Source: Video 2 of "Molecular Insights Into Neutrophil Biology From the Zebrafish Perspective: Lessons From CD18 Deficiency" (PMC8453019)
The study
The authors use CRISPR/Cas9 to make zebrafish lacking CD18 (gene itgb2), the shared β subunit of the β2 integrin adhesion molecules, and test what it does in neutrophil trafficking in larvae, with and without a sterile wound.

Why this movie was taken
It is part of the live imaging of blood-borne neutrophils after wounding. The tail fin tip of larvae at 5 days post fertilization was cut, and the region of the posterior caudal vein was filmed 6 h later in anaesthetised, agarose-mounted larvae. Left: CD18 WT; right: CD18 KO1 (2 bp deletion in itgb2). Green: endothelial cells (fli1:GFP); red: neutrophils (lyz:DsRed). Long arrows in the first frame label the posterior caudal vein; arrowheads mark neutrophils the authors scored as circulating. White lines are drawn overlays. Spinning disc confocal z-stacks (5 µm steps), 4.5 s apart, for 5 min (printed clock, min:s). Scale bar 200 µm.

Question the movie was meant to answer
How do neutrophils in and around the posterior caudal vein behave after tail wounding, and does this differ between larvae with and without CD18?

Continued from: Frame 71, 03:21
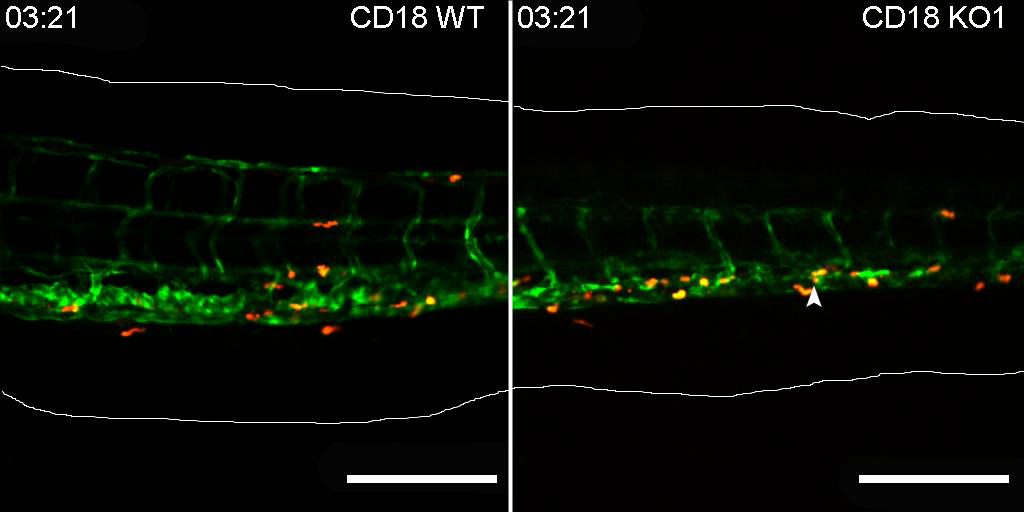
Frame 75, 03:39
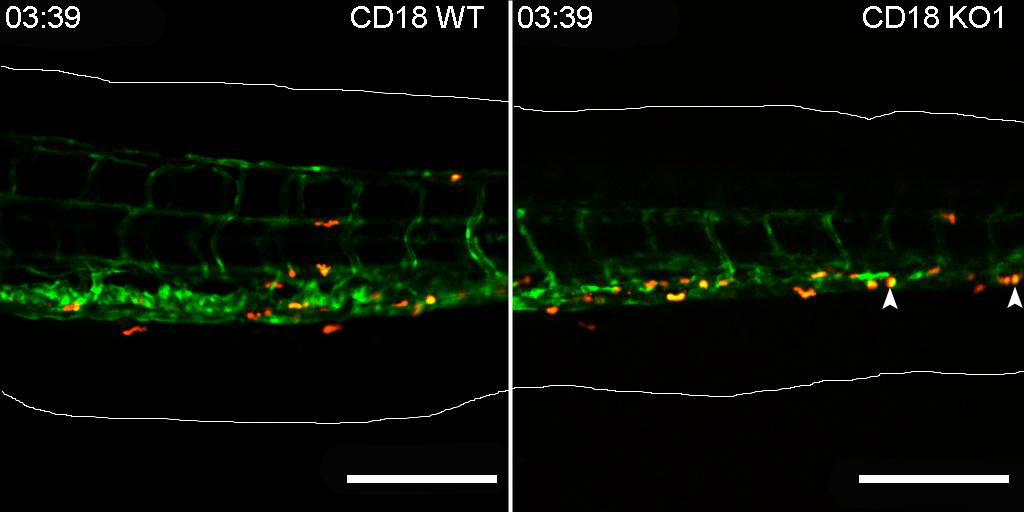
Venous flow carries the small knockout neutrophil out of view headward, and more cells follow, so traffic resumes without any capture being seen. If the faint matches are right, it advances about 115, 80 and 115 µm in successive 4.5 s steps (roughly 25, 17 and 26 µm/s), then is gone by 03:39. My "even pace" at 03:21 was therefore only temporary. Its slow phase was reversible, as fluctuating flow, a change of depth in the stream or transient rolling could each produce.

A rounded, brighter knockout neutrophil appears beside a resident cell at 03:30, then advances about 80 and 65 µm (18 and 14 µm/s). It now lies next to another stationary neutrophil, too briefly to call contact or arrest. A fainter, unmarked cell ahead of it moves about 100 and 90 µm over the same steps. A second marked newcomer enters from the tail side.

The knockout trunk neutrophil bends its front ventrally with little advance, and the fin neutrophil shifts slightly tailward. Most wild-type neutrophils hold position, but the ventral fin cell, whose bulk had lain at its headward end, moves its bulk tailward by a few micrometres, a slow repolarisation. None is marked in transit in the wild type, so the clearest current difference is venous traffic, which may reflect sporadic supply.

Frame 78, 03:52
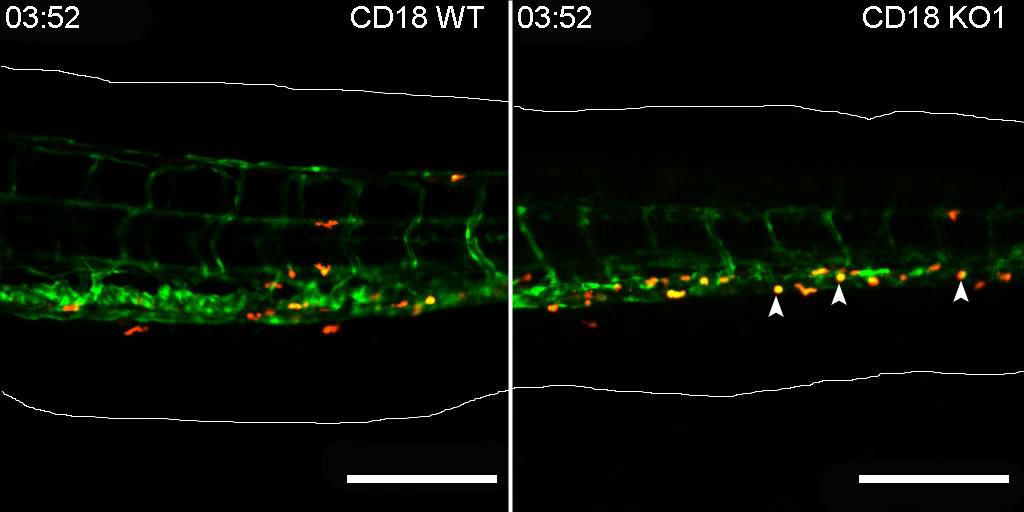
A knockout neutrophil nearly stops in the vein, so CD18 is not needed for strong slowing there. The rounded cell beside a resident advances about 42, 18 and then 6 µm in successive 4.5 s steps (9, 4 and 1 µm/s). Meanwhile, the newcomer covers about 95, 125 and 95 µm (21–28 µm/s) on a slightly more ventral path, drawing level at 03:48 and passing it by 03:52. A general flow dip cannot explain this difference. The slowed cell may be tethered by selectins or non-β2 integrins, squeezed among resident cells, or in a slow side path; lasting arrest is unproven.

This further weakens my suggestion that the wild-type follower's near-stall at 01:07 reflected β2-integrin drag. An unmarked knockout cell also seems to speed up headward (about 14, 27 and 49 µm per step), possibly a loosely held cell released into the flow, and a third marked cell appears tailward of the others.

The knockout trunk neutrophil compacts with little advance. Most wild-type neutrophils hold position, the ventral fin cell edging a few micrometres tailward, with none marked in transit.

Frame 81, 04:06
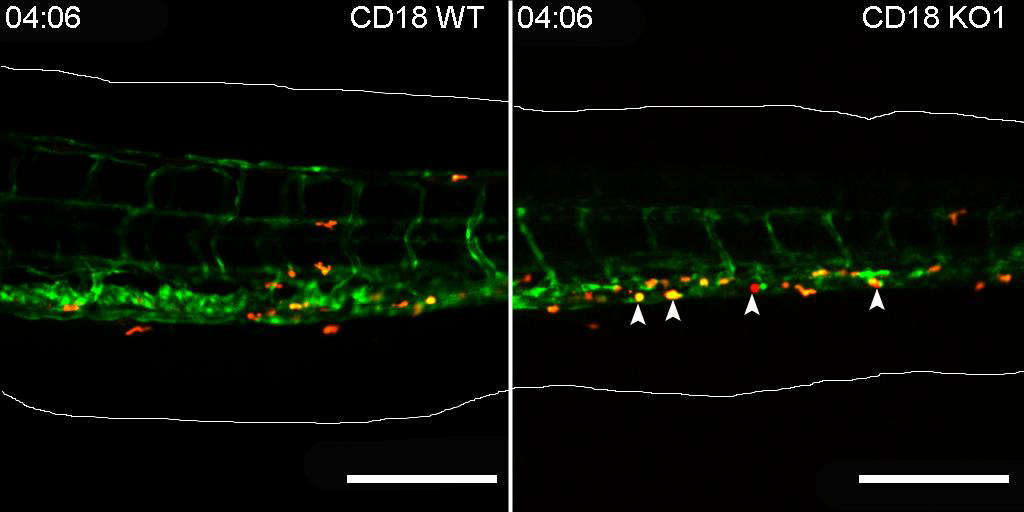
The nearly stopped knockout neutrophil is carried off again, so its hold was brief and reversible rather than arrest. It advances about 35, 105 and 80 µm in successive 4.5 s steps (8, 24 and 17 µm/s), ending over a resident neutrophil. The cell that overtook it covers about 75, 50 and 60 µm, touching the same resident in projection at 04:01 before leaving it behind. In the middle step one cell speeds up while the other slows, so local release or a change of depth in the stream explains this better than bulk flow. Weak selectin-type tethering without CD18 is one possibility.

Two more marked cells follow from the tail side. One, if correctly matched, moves roughly 115 µm in the last step; its DsRed signal lies slightly headward of its GFP-channel signal, as expected for movement between exposures. The trunk neutrophil re-extends protrusions with little displacement. Wild-type neutrophils hold position, with none marked in transit.

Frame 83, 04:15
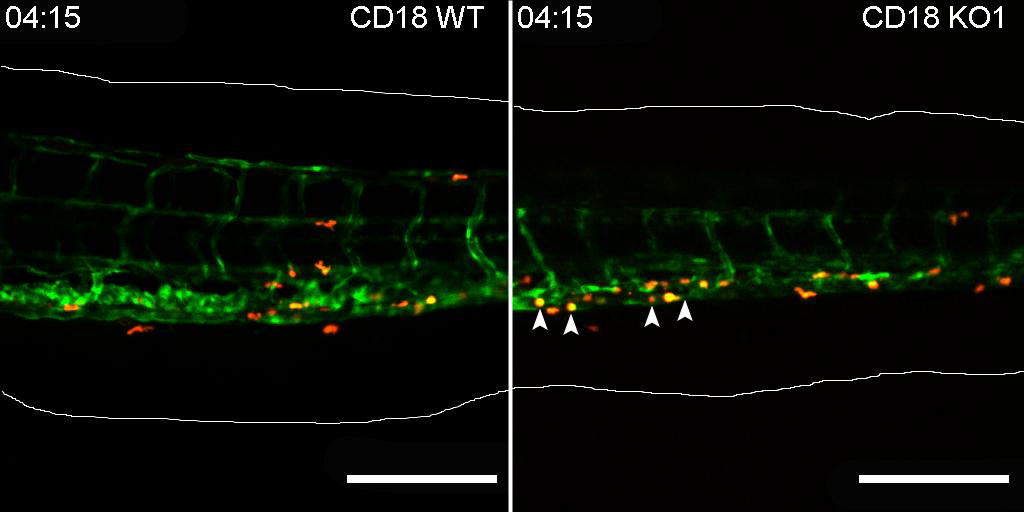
A small convoy of knockout neutrophils moves headward in the vein, and none of them arrests. Matched by order and brightness, the best reading is five cells. The first two, including the one that nearly stopped at 03:52, cover roughly 70 and 100 µm by 04:10. The leader then appears to leave the view and the other advances about 75 µm (17 µm/s), so its earlier hold had no lasting effect.

The next two probably move about 160 and 95 µm, then both about 80 µm (18 µm/s). These similar later steps suggest shared flow, while the unequal first ones suggest different depths in the stream. The last marked cell is hard to distinguish at 04:15, so its speed is uncertain. The cells leave a resident neutrophil in place, again showing free and held cells side by side without CD18.

The knockout trunk neutrophil spreads into two lobes with little displacement. Wild-type neutrophils hold position, with none marked in transit.

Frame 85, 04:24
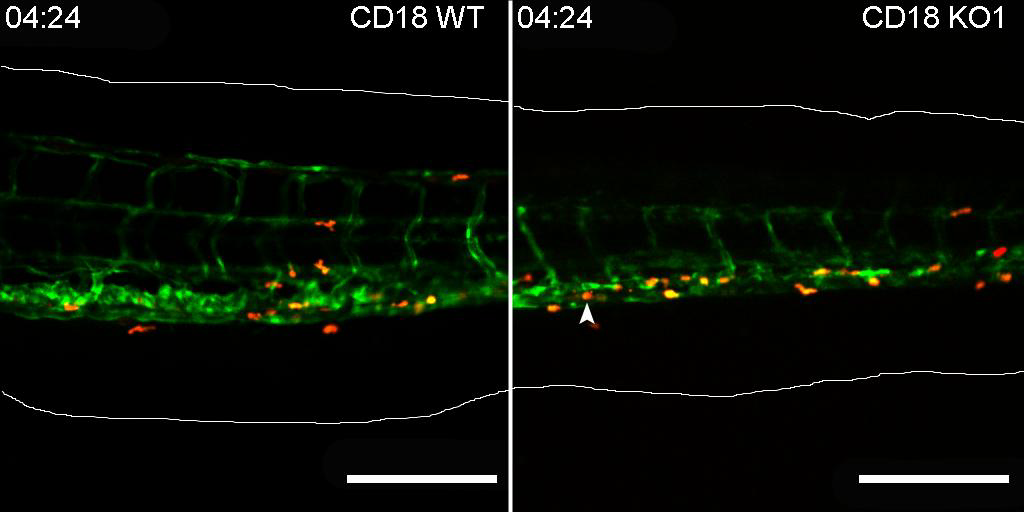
The knockout's convoy thins as venous flow carries its leaders headward out of view, while the last cell slows or is hidden beside a resident neutrophil. The first two marked cells are gone by 04:19; the second needed at least 70 µm (16 µm/s) to leave. If order is kept, the next two advance about 85 and perhaps 115 µm, closing to within 15 µm of each other. Then they part: the leader disappears, probably out of view, while the only marked cell lies just 15 µm farther on. It coincides with a neutrophil already there at 04:15, so slowing, overlap or mistaken identity are all possible, and arrest cannot be claimed.

A new lyz:DsRed disc appears near the knockout's caudal artery, about 25 µm tailward of a GFP-channel disc. This offset is opposite to that of venous cells, as expected for tailward arterial flow. The knockout trunk neutrophil stretches along the body axis with little displacement. Wild-type neutrophils hold position, with none marked in transit.

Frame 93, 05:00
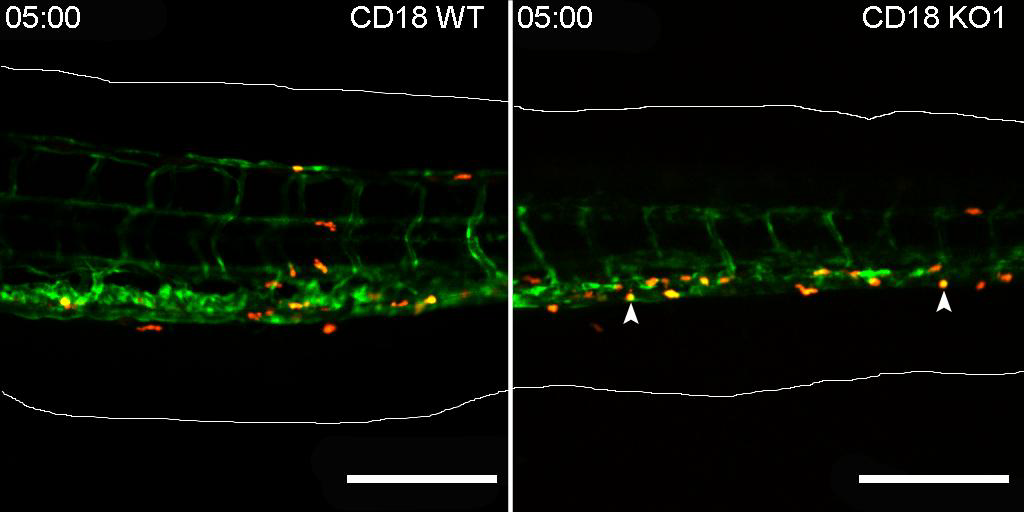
Blood again carries neutrophils headward through the knockout vein. The marked cell at 04:24 left its resident neighbour and moved about 70 µm in the next 4.5 s, so it was not arrested. Two newcomers then cross much of the view at about 17–37 µm/s, passing resident neutrophils, and a third starts at about 13 µm/s. None is captured.

In the wild type, a bright neutrophil appears for one stack at 04:37 beside the caudal artery, near the base of an intersegmental vessel. At 04:42 a similar cell straddles the junction of an intersegmental vessel with the vessel along the dorsal trunk, about 115 µm away. If they are the same cell, it was carried up from the artery. It then elongates inside the dorsal vessel and stays within about 10 µm for 18 s. This is the first likely arrest after arrival by flow. β2-integrin adhesion could hold it, but so could lodging in a narrow vessel or sluggish flow. Further brief discs near the wild-type artery and trunk at 04:46 suggest another fast, unmarked cell.

Tissue crawling continues in both larvae: the knockout trunk neutrophil pulls in its rear and advances about 15 µm tailward, and the wild-type ventral fin neutrophil about 17 µm. More venous traffic without CD18 is thus the clearest difference, though one larva each cannot separate failed adhesion from greater neutrophil supply.

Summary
Neutrophils in the larval tail form two populations: cells held in or beside the posterior caudal vein or crawling in tissue, and cells carried in blood. Neutrophils known to reside in the haematopoietic tissue probably account for many of the stationary ones. In the wild type, two marked cells travelled headward from 00:35 to 01:34, mostly at 3–23 µm/s, and both appear to leave the view headward, uncaptured. In the knockout, marked neutrophils came in bursts (00:00–01:38, 02:09–02:18 and 03:08–05:00), usually at 10–40 µm/s with surges to about 60, and faint unmarked ones also passed, some during the first lull. They passed stationary neighbours without lasting arrest. One nearly stopped at 03:48–03:52, then was carried off by 04:01. In the wild type, a neutrophil seen beside the caudal artery at 04:37 probably reached the dorsal trunk vessel by 04:42, where a cell then stayed nearly still for 18 s. Meanwhile, other neutrophils crawled without CD18: from 00:00 to 05:00 the knockout trunk cell moved about 95 µm, mostly tailward along the dorsal vessel. Venous transit thus stayed headward while crawling cells tended toward the wound.

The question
Partly. Most neutrophils around the vein hold position in both larvae, while a minority circulate. The difference is traffic: about 18 marked cells in the knockout, present in 52 of 68 stacks, against two in the wild type, present in 14. This fits impaired adhesion without CD18. Wild-type circulation is undercounted, because a few unmarked cells flash past near its artery and intersegmental vessels (02:50, 04:37, 04:46). Speed separates the larvae poorly, because ranges overlap and the knockout near-stall at 03:52 needed no β2 integrin. The movie shows neither venous capture nor exit from the vein in the wild type, so it cannot identify the failed step. With one larva each, neutrophil supply, flow and vein width remain alternatives; in other work, tail transection alone raises circulating neutrophils by 6 h [PMC7604347].

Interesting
1. Neutrophils crawl tailward in both genotypes. Between 00:00 and 05:00 the knockout trunk and fin cells move about 95 and 60 µm, and a wild-type dorsal trunk and a fin cell about 30 and 25 µm, the latter only after a slow turn from a headward lean. Wound guidance may not need CD18. Movement is certain, its cause moderately so. Test: track many cells in wounded and unwounded larvae of both genotypes.

2. A knockout neutrophil slows to about 1 µm/s at 03:52, is overtaken, then released. Selectins, other integrins or crowding could hold it. The slowing is fairly sure, the mechanism a guess. Test: fast imaging with flow tracers, blocking selectins or α4β1.

3. Many circulating neutrophils give more GFP-channel signal relative to DsRed than trunk and fin crawlers, with resident cells in between and some overlap. This could mark younger cells, through immature DsRed's green emission or residual fli1 activity, or reflect brightness and bleed-through. Because DsRed is saturated, the pattern is only suggestive and its meaning unknown. Test: image lyz:DsRed larvae lacking fli1:GFP, unsaturated, and photoconvert neutrophils to follow their age.

